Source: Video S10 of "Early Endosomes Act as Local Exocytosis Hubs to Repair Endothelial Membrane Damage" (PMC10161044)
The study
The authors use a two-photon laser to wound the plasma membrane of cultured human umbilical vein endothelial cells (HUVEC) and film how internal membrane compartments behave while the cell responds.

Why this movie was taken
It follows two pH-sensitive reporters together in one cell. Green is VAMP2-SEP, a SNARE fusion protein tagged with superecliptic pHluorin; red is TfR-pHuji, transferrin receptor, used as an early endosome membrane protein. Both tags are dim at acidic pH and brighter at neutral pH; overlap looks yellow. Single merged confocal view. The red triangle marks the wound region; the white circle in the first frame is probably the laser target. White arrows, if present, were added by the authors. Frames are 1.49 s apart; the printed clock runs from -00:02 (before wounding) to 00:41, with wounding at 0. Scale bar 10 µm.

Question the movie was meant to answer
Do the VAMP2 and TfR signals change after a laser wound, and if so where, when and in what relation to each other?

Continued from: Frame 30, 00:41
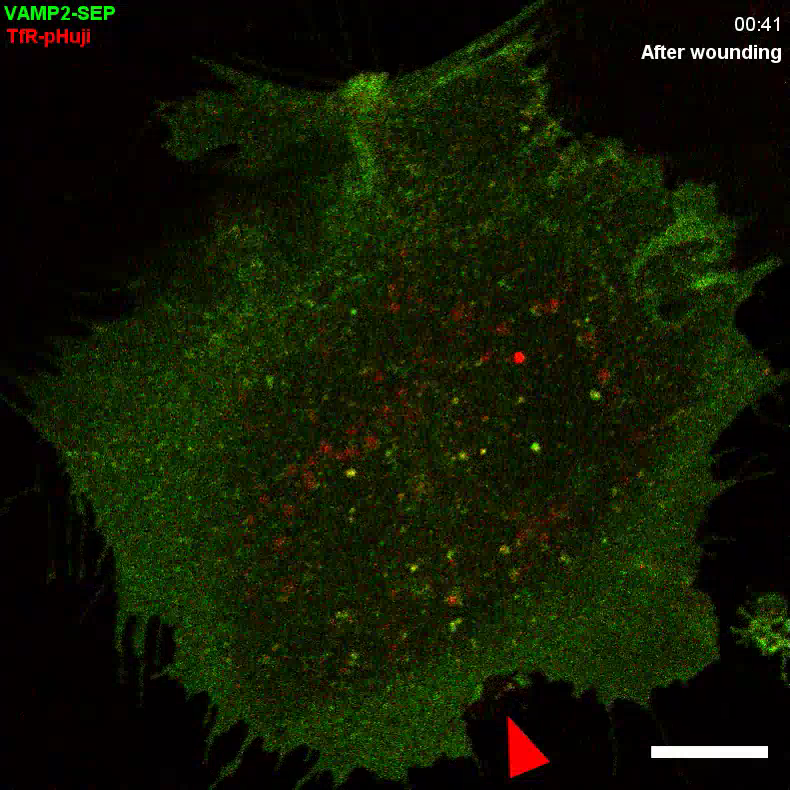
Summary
This endothelial cell keeps VAMP2 and transferrin receptor (TfR) partly in acidic endosomes, where both tags are quenched. Brightening reports a lumen nearing neutral pH, by fusion with the plasma membrane or by loss of acidity without fusion. Before wounding (-00:02), VAMP2 forms mainly a surface haze and TfR a weaker haze with faint interior puncta. By 00:01, more than a hundred compartments carrying both proteins brighten across the wounded half of the cell. The response extends beyond 40 µm at 00:02 and reaches the far end, about 50 µm away, by 00:04. That is too fast for vesicle transport, so a spreading signal, probably calcium, likely acts on compartments in place. By 00:08 a typical responder keeps a third of its peak rise, and fewer than one in ten remain bright at 00:41. As puncta clear, the VAMP2 haze in the wounded half stays roughly a tenth brighter than before, and one streak near the wound lengthens to over 6 µm at 00:05 at nearly constant total signal. Both fit cargo entering the surface better than re-acidification alone. The wound leaves a notch that stays open; from about 00:26 both its lips carry small VAMP2-rich patches. The movie does not show when the membrane reseals.

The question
Both signals change after the wound: the movie shows this clearly when 00:01, 00:02 and 00:04 are compared with -00:02. The responding puncta are scattered through the cell, beginning in the wounded half and reaching the far end within about 4 s, rather than gathering at the wound. Over nine in ten of the co-labelled responders brighten in both reporters in the same frame, and the two signals largely fade together (00:04 to 00:14), although TfR-only structures do not respond and reporter balance varies among the survivors. The relation is therefore answered only partly: frames 1.49 s apart cannot show which reporter leads, and pH reporters alone cannot prove fusion. A companion recording helps: after wounding, TfR-pHuji brightens where the early endosome marker GFP-2xFYVE vanishes, and hardly at all where it stays, as expected if those endosomes fuse. Calcium-triggered early endosome exocytosis is also reported in wounded cells [PMC10667805, PMC11672324]. This is one cell, without an unwounded control.

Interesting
The margin beside the wound advances. From about 00:14 to 00:41, the edge between the wound and the ruffled flank pushes outward by roughly 2-4 µm, filling spaces between its spikes, with no comparable sustained advance on the other side of the wound. This could be lamellipodial spreading, perhaps supplied by added membrane. I am confident of the advance but not of its link to wounding. Actin imaging, Arp2/3 inhibition and unwounded controls would test it.

About 20 of 266 compartments stay bright and in place for 40 s while neighbours clear. They may be fused with trapped cargo, or sealed with slow proton pumping. The persistence is clear; the cause is open. Brief external acid would quench only lumens open to the medium, and ammonium would reveal re-acidified ones.

Calcium alone may not be enough. In a companion recording, histamine, used to raise calcium without a wound, leaves GFP-2xFYVE endosomes in place, whereas in other cells an ionophore does trigger early endosome exocytosis [PMC10667805]. The size or place of the calcium rise may matter; imaging calcium alongside these reporters would test this.

TfR-only clusters and the very bright spot barely respond. They could be a separate, less calcium-sensitive endosome pool lacking VAMP2, or autofluorescent lysosomes. I am moderately sure they differ from the responders. Untransfected cells and Rab11 or LAMP1 markers would separate these possibilities.

